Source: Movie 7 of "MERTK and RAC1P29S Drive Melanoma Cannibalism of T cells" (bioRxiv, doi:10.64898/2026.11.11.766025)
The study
Metastatic melanoma cells have been reported to take up other cells, including lymphocytes. The authors culture human melanoma lines with Jurkat T cells (a human leukaemia T cell line) and test whether RAC1 P29S, an activating mutation in a GTPase that regulates actin, affects this behaviour. They compare the patient-derived IGR1 line, which carries the mutation, with an isogenic line in which it was reverted to wild type.

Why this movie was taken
It shows the revertant line, IGR1-RAC1 WT (label top left), with living, untreated Jurkat T cells; a companion movie shows the mutant line. Melanoma cells are stained with CellTrace-CFSE (green), T cells with CellTrace-FarRed (magenta), over brightfield (grey). Single panel. Imaging began right after T cells were added, at about five per melanoma cell plated. Single confocal slice, 20x objective, acquired every 1.5 min; printed clock 0.0 to 748.5 min. Scale bar 20 µm.

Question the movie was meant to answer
How do these melanoma cells and living T cells behave towards each other over about 12.5 h, and does T cell material come to lie inside melanoma cells or not?

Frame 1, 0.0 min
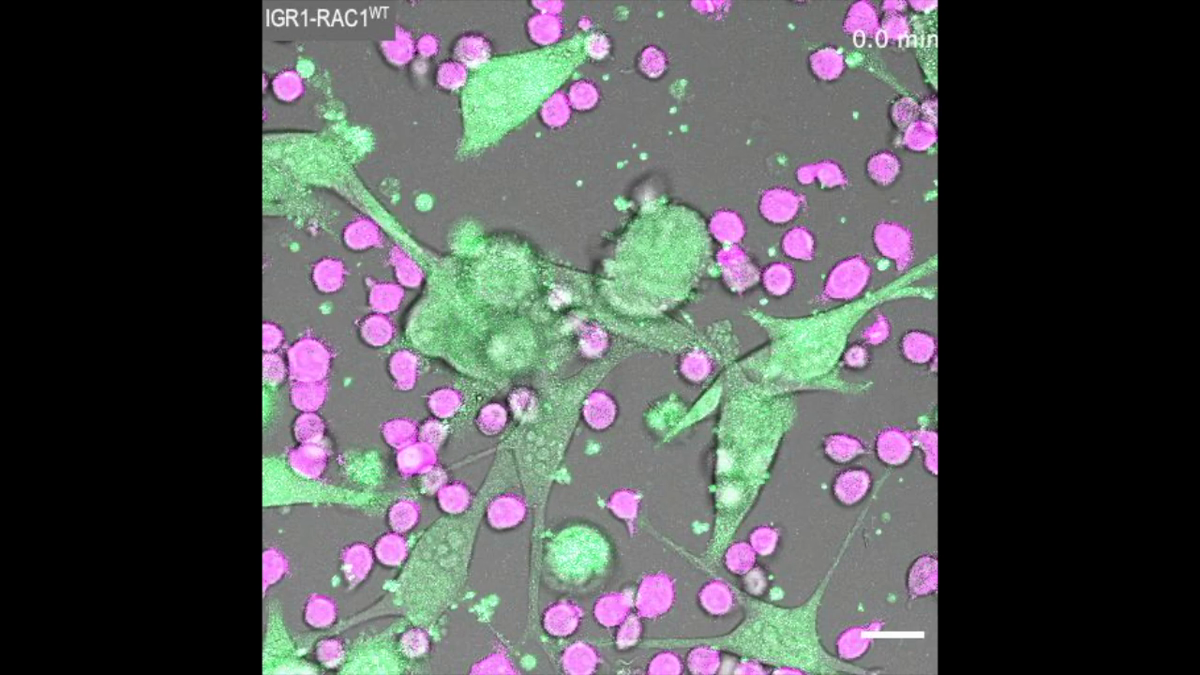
Adherent human melanoma cells are meeting living Jurkat T cells, and the question is whether contact stays at the surface or leads to engulfment. Uptake would require a melanoma cell to bind its neighbour, push actin-rich membrane around it and seal it into a vacuole. RAC1 supports such protrusion when GTP-bound, by driving branched actin assembly through WAVE and Arp2/3. The P29S mutation speeds nucleotide exchange and so favours the active state (PMC12702776); in this revertant, RAC1 should again depend on normal upstream control. Healthy T cells also expose few "eat-me" signals, so they are probably poor targets.

At the start, the CFSE-labelled melanoma cells are mostly spread, anchored by tapering processes, with a few rounded or piled up. Two spindle cells, one just below the central cluster and one to its lower left, hold clusters of round bodies about 4 µm across. These mostly carry more CFSE than the material around them, so they are probably nucleoli rather than vacuoles, and they are not a sign of T cell uptake. CFSE-bearing fragments nearby are probably melanoma debris. The FarRed-labelled T cells, about 10 µm across, are mostly round and intact; some have a small tail or protrusion, suggesting polarised, motile cells. Several already touch melanoma edges, and a few paler ones overlap the central cells. Having just been added, these probably lie on top, which a single slice cannot prove. No T cell is clearly internalised yet.

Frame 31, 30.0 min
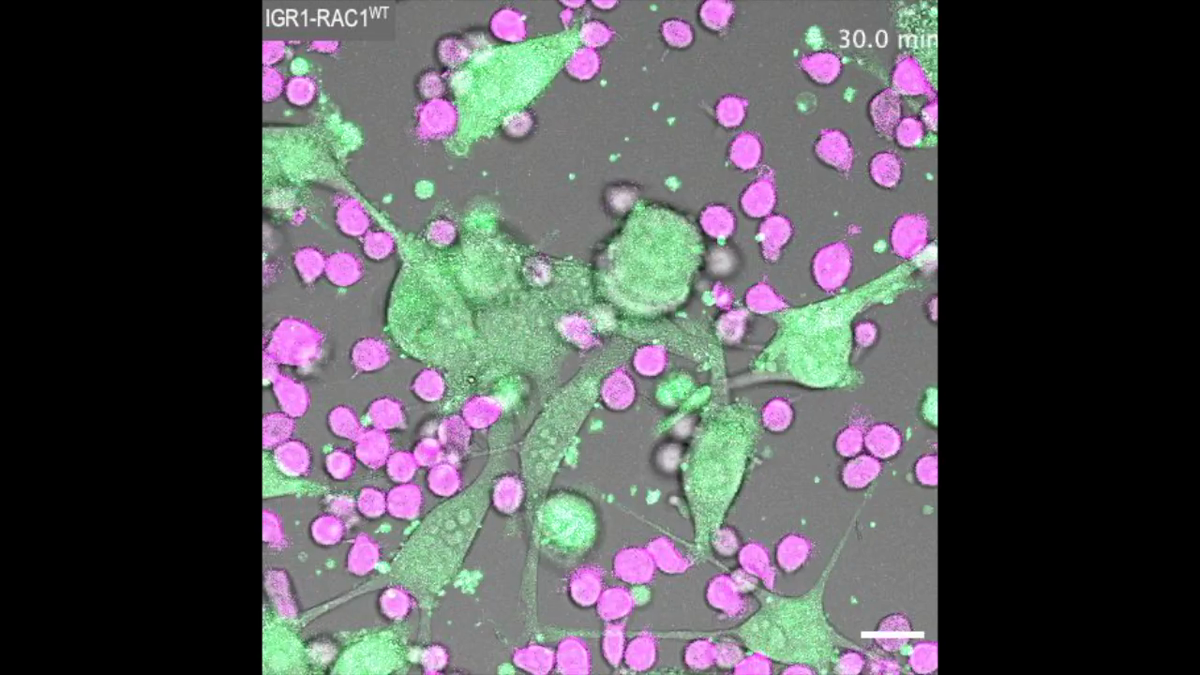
The T cells are sampling melanoma surfaces without being captured: over these 30 minutes they shift position, exchange neighbours and change between round and tailed shapes, while none is clearly enclosed. Nearby T cells move in different directions, which fits weak crawling by their own actin cortex better than shared drift, although settling may also contribute. Several now line the flank of the upper melanoma cell and crowd beside the lower-left spindle cell, suggesting loose, reversible adhesion.

The FarRed-labelled cell over the central cluster has shifted and elongated, supporting a position on the surface; a pale neighbour persists there, and its depth remains unresolved. The round bodies in the two spindle cells stay in compact groups without evident FarRed, as nucleoli would. The melanoma cells are remodelling too: two on the right have pulled in or narrowed their processes and partly separated, probably through actomyosin contraction and adhesion turnover. Protrusive and contractile machinery therefore works, but no membrane cup visibly closes around a T cell.

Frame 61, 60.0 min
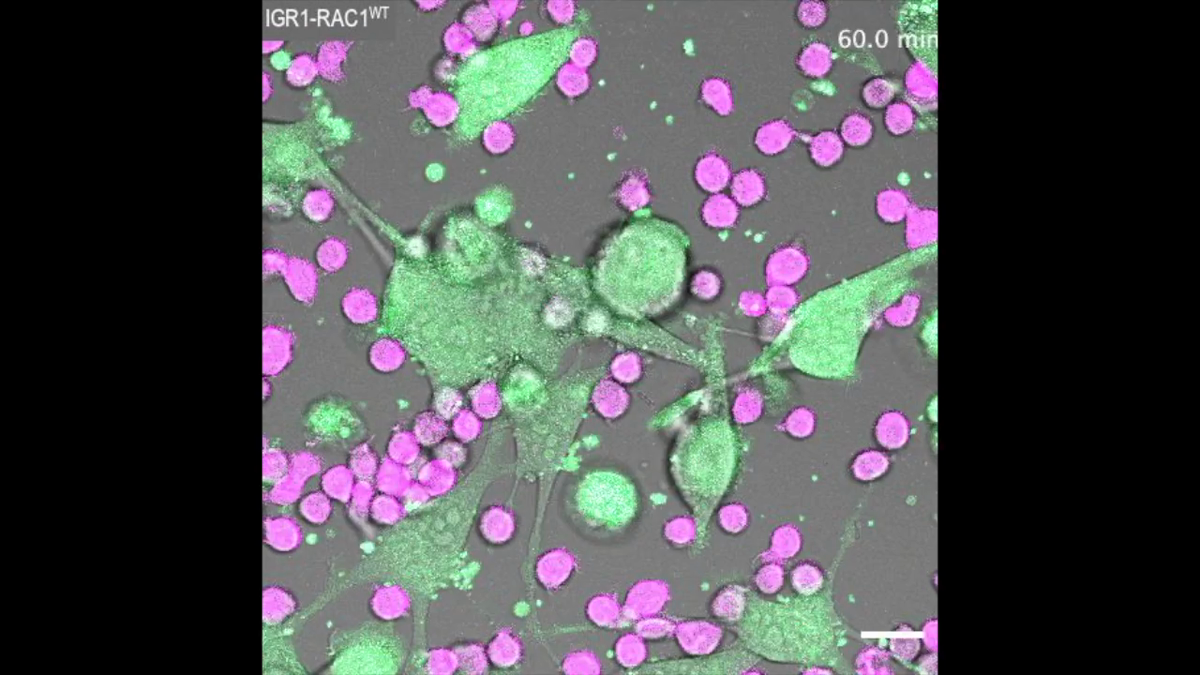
The T cells keep touching the melanoma cells without being taken in, and they increasingly adhere to one another. Beside the lower-left spindle cell they pack into a tighter cluster, and a trio in the open space stays together for about 20 minutes while its members shift shape. This is probably homotypic adhesion, perhaps through integrins, which holds T cells together as well as or better than they hold melanoma.

Several T cells stay against the upper flank of the right-hand melanoma cell, and another moves into the concavity on its opposite side, yet all remain at the margin. That melanoma cell broadens and thickens its long process, so it can protrude, but no cup closes around its neighbours. The central spindle cell meanwhile shortens. The large cell beside the central cluster rounds into a smooth sphere by about 50 min, which could be entry into mitosis.

Over the central cluster, the formerly bright T cell now looks pale and refractile. It has probably risen out of the confocal slice on top of the melanoma cells, though internalisation cannot be excluded.

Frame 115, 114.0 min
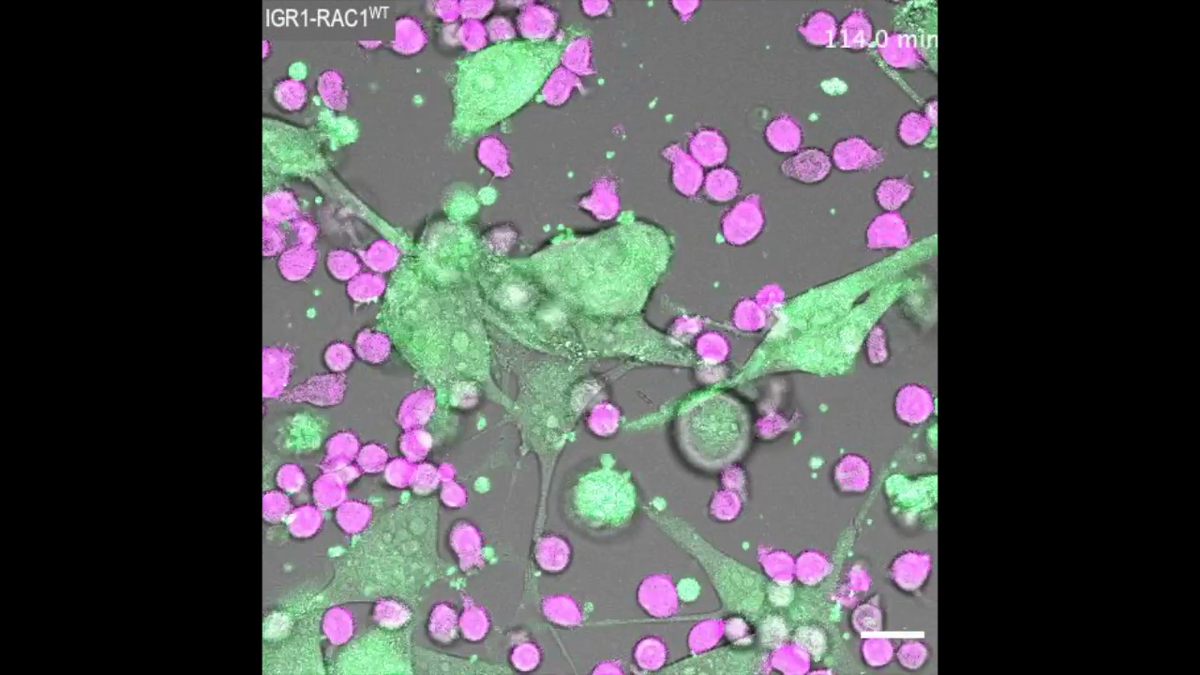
The melanoma cells are dividing and changing shape, yet their contacts with T cells remain transient. The rounded cell beside the central cluster lengthens from about 63 min, pinches at its waist by 67.5 min and shows a cleft across it by about 78-82 min. Both lobes then flatten from about 87 min. This order and speed fit anaphase elongation, furrowing and respreading, so the cell is probably finishing mitosis, although the border between its daughters blurs as they spread. The spindle-shaped cell below the right-hand melanoma cell does the opposite: it withdraws its processes by 78 min and stays round, as in mitotic rounding, although no DNA marker confirms this.

One T cell briefly overlaps the right-hand cell's long process and is gone within about 10 minutes, and the T cell in its concavity stays outside. The large T cell clump loosens, and the trio briefly becomes a pair, so homotypic adhesion is also reversible.

Several pale, refractile bodies now overlap the lower-right melanoma cell, where T cells had gathered at its edge. At least one T cell loses visible FarRed as it moves from the margin over the cell by about 80 min, so these are probably T cells lying above the slice. No enclosing cup is seen, but internalisation there and in the central cluster remains unresolved.

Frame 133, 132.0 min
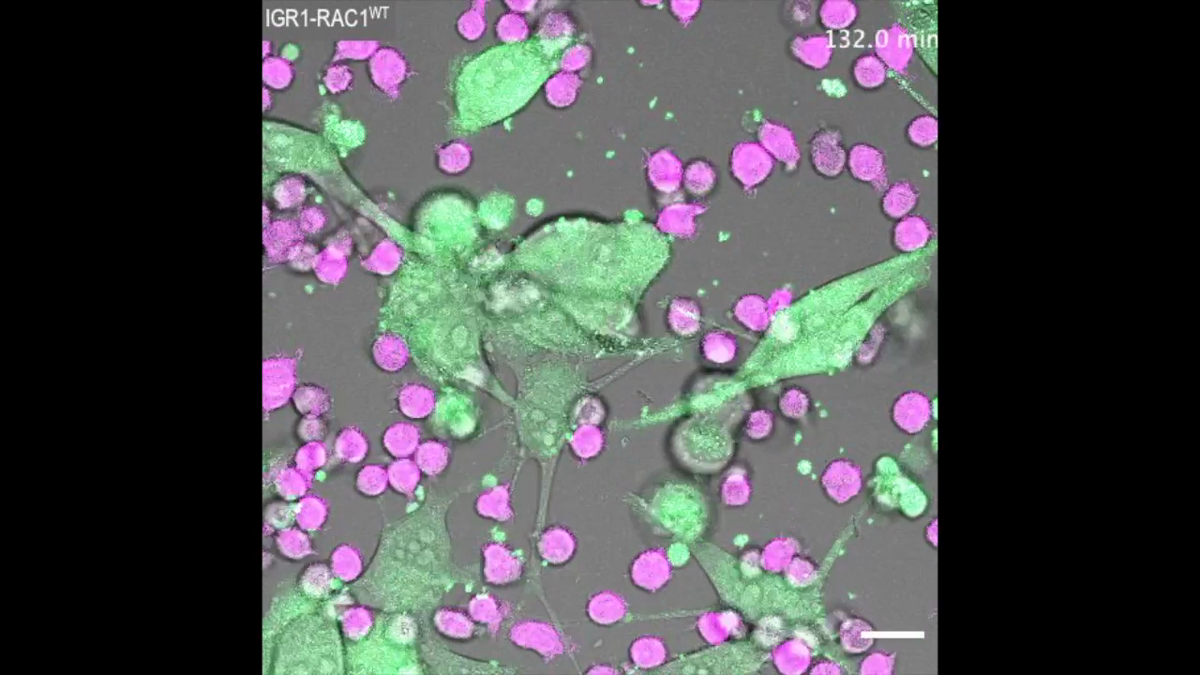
A melanoma cell is now probably dividing: the cell that rounded by 78 min holds its sphere until 127.5 min, then becomes two lobes by 132 min. That abrupt change fits anaphase elongation and furrowing by an actomyosin ring, strengthening the mitotic reading, although two separated daughters are not yet visible. Within the central cluster another melanoma cell domes up again from about 123 min, so its earlier flattening was not lasting.

T cell contacts remain reversible. One T cell reaches the lower tip of the upper melanoma cell, turns pale there around 126 min, and what is probably the same cell lies just outside with strong FarRed by 132 min. This supports reading some pale bodies as T cells lifted out of the slice; the pale bodies over the central cluster remain unresolved. In the open space T cells join into a chain, then separate. No melanoma cup closes around any of them.

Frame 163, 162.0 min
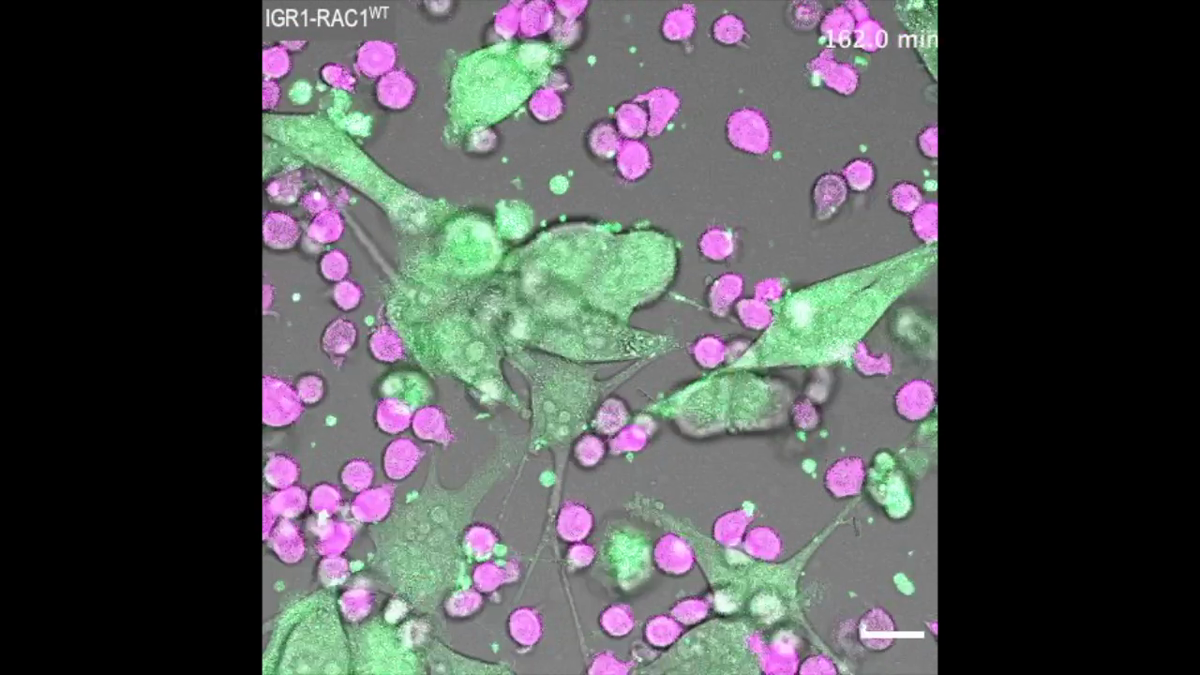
The melanoma cell that entered division has now cleaved. Two separate rounded daughters lie apart by about 134 min and are clearest at 144-148 min. They then turn together beneath the right-hand cell's process, lie side by side by 156 min, and by 162 min have broadened against each other along a visible boundary. This confirms cytokinesis and suggests the daughters are rebuilding adhesions and respreading. The upper-left melanoma cell also widens its process toward the central cluster, so protrusion remains active.

T cells still engage these surfaces without visible capture. About five crowd between the central cluster and the right-hand cell around 151.5 min, then spread out within 10 minutes. The T cell in that cell's lower concavity bends into a crescent but stays outside, probably through its own cortical remodelling. A T cell settles again at the upper melanoma cell's tip and pales, as one did earlier, again suggesting a rise out of the slice. A pale, T cell-sized body persists over the right-hand cell without clear FarRed; its depth and identity are unresolved.

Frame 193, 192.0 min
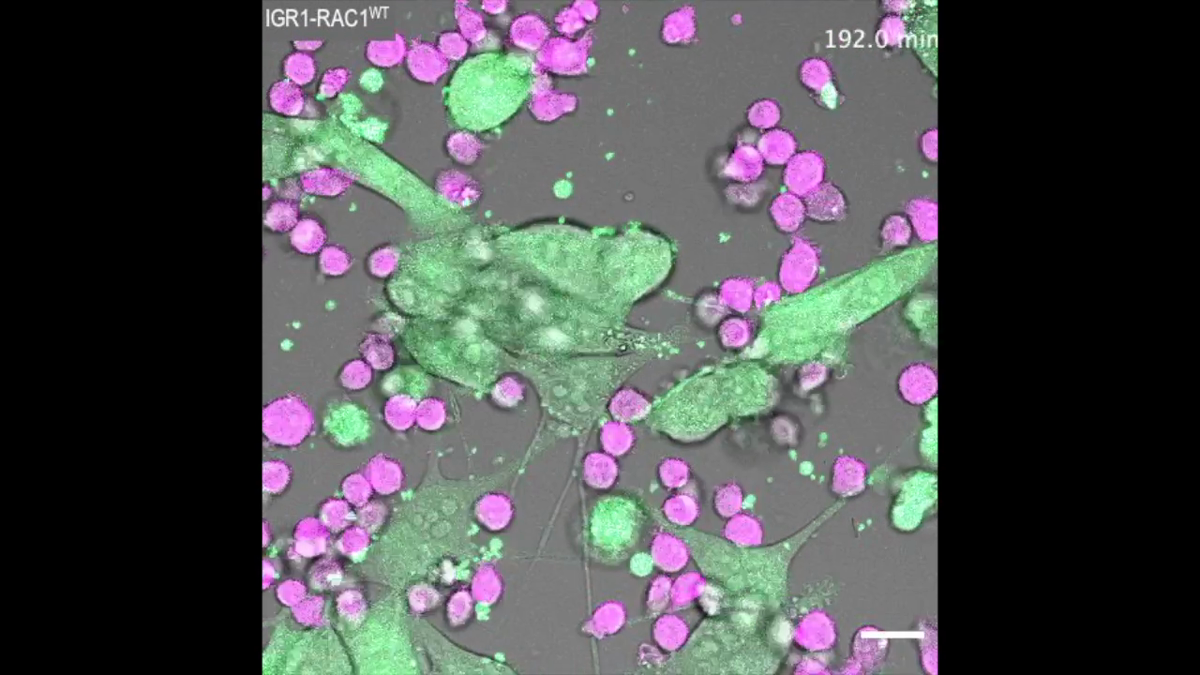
The T cells now bind each other more visibly than they bind melanoma. In the open space, a loose group of four drifts toward the large T cell and a dimmer pair, and by 187.5-192 min they touch in one cluster of about eight, strengthening the case for homotypic adhesion.

The pale body that persisted over the right-hand melanoma cell slides to that cell's edge by about 172 min, protrudes beyond it by about 177-180 min and shows FarRed outside it by about 190 min. It was therefore probably a T cell riding on the melanoma surface above the slice, not an engulfed one. Pale bodies over the central and lower-right melanoma cells remain unresolved.

The melanoma cells keep remodelling: the dome in the central cluster is gone by 168 min, probably by respreading, while the upper cell withdraws its lower tip and becomes oval by 187.5 min, likely through cortical contraction. The two daughter cells stay pressed together beneath the right-hand cell's process, with a notch still marking where they meet although the seam itself grows faint. No cup closes around a T cell.

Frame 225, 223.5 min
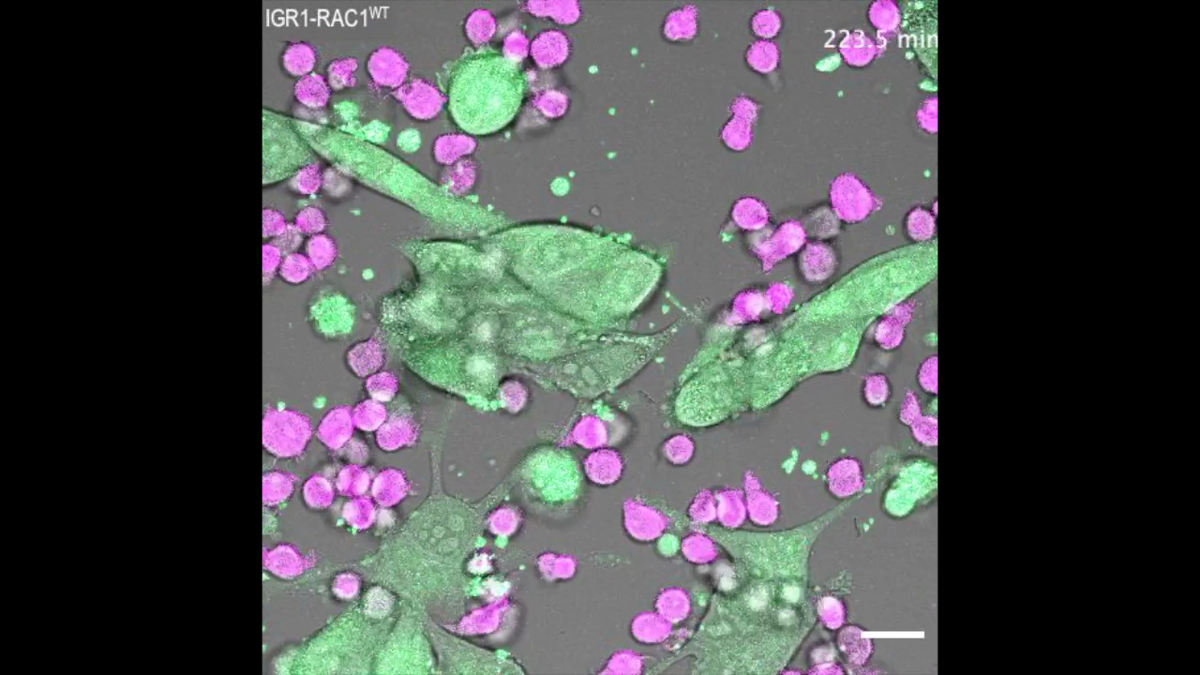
The melanoma cells keep rebuilding their adhesions, while their T cell contacts last longer without clear engulfment. One T cell stays docked at the lower flank of the central cluster throughout. Its FarRed fades around 207-211.5 min and returns by 223.5 min, which fits movement in and out of the slice and shows that paleness alone is not uptake. At the right-hand cell's upper edge, a compact, knobbly FarRed-bright body, probably a dying T cell, has stayed attached outside since at least 114 min.

At the cluster's opposite margin, speckled CFSE-bearing membrane comes to overlap a pale body from about 204 min. This could be spreading beneath a T cell or an attempt at wrapping; no FarRed-filled vacuole is evident. More pale bodies now overlap the lower-right melanoma cell, also at unresolved depth.

The central spindle cell loses its long trailing fibres by 204 min and extends sideways, consistent with rear detachment and renewed protrusion. The daughters reconnect with the right-hand cell by 219 min, while the upper cell rounds further. The open-space T cell cluster partly disperses, so homotypic adhesion remains reversible. Rounded, CFSE-labelled cells also drift several cell widths, so some T cell movement may be passive.

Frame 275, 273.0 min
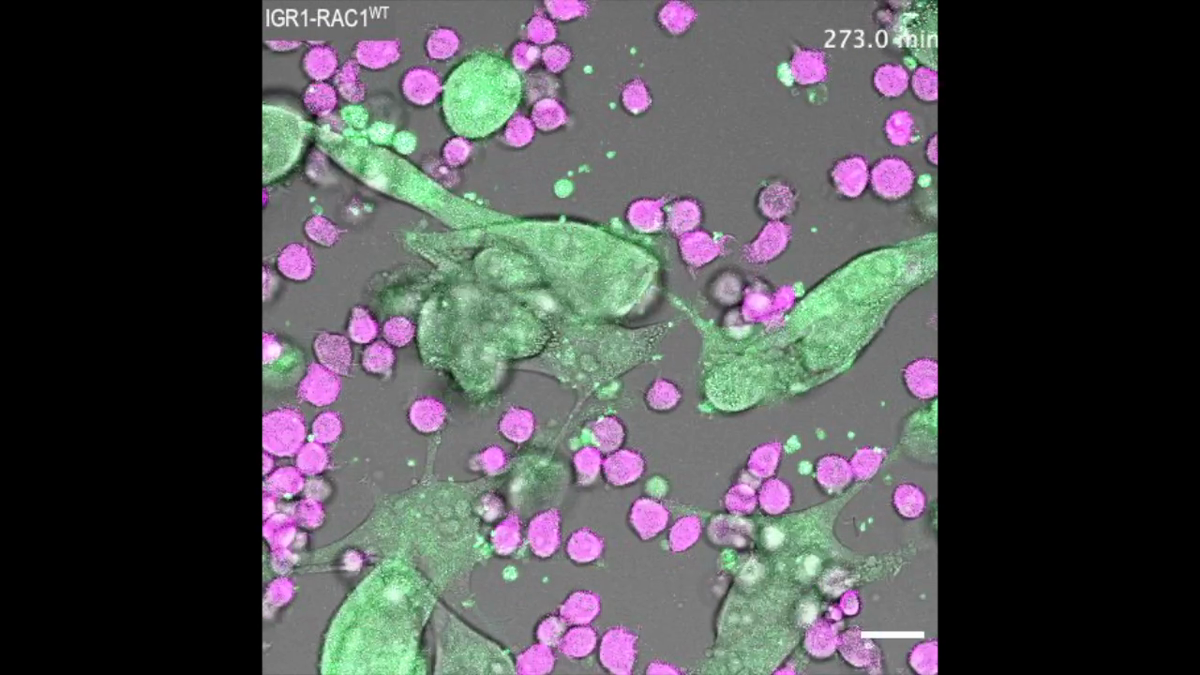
The central melanoma cluster is contracting, and one long T cell contact ends without uptake. Its lower-left cell pulls in its spread margin after about 255 min and becomes a tall, folded dome by 273 min, probably as actomyosin tension overcomes adhesion to the substrate. The T cell docked at that flank turns FarRed-bright again by 240 min, and by 265.5 min what is probably the same cell lies free below it: well over an hour of contact did not commit it to engulfment.

The rounded CFSE-labelled cell beside the lower-left spindle cell blurs and dims by 265.5 min, probably by leaving the slice, so loss of signal with focus affects both cell types. The right-hand cell extends a thin process to the cluster, showing that protrusion still works.

Pale bodies persist over the lower-right cell, still unresolved. Small FarRed-bearing bodies at its flank may be blebs or fragments of a damaged T cell.

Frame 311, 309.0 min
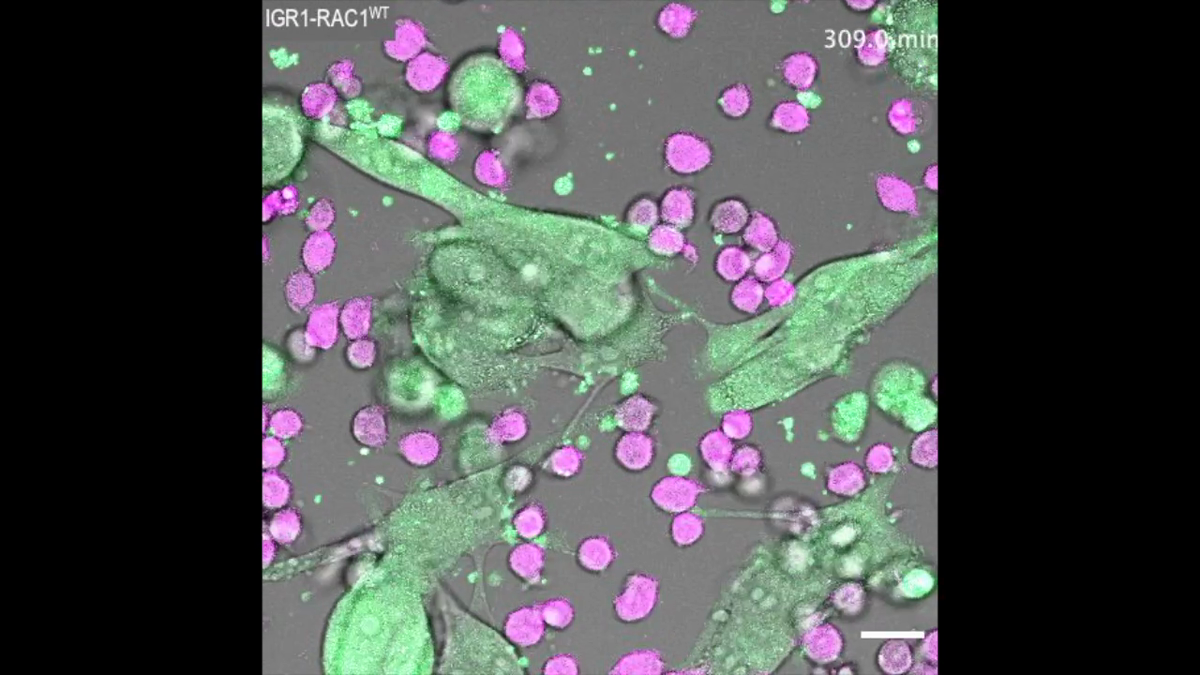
The central melanoma cluster reverses much of its contraction, so the folded dome at 273 min was a temporary shape. Its lower-left cell puts out a smooth, thin margin by 297 min and is broadly spread by 309 min, probably as actin-driven protrusion and new adhesions overcome cortical tension. A neighbouring lobe at the opposite end instead rounds up from about 297 min, and the upper melanoma cell, oval until now, becomes a smooth sphere by about 303 min, as cells do on entering mitosis.

T cells press against the left flank during this respreading and change shape, but the advancing margin does not visibly wrap them. Beside the right-hand melanoma cell, pale bodies give way to FarRed-bright T cells by 279-285 min, which later form a cluster of about six outside it, again favouring T cells lifted out of the slice over uptake.

The rounded CFSE-labelled cell near the lower-left spindle cell brightens by 279-297 min and dims again, supporting focus loss. Lobulated CFSE-labelled bodies arriving nearby are probably loose, damaged melanoma cells. Pale bodies over the lower-right cell persist without clear FarRed, still unresolved.

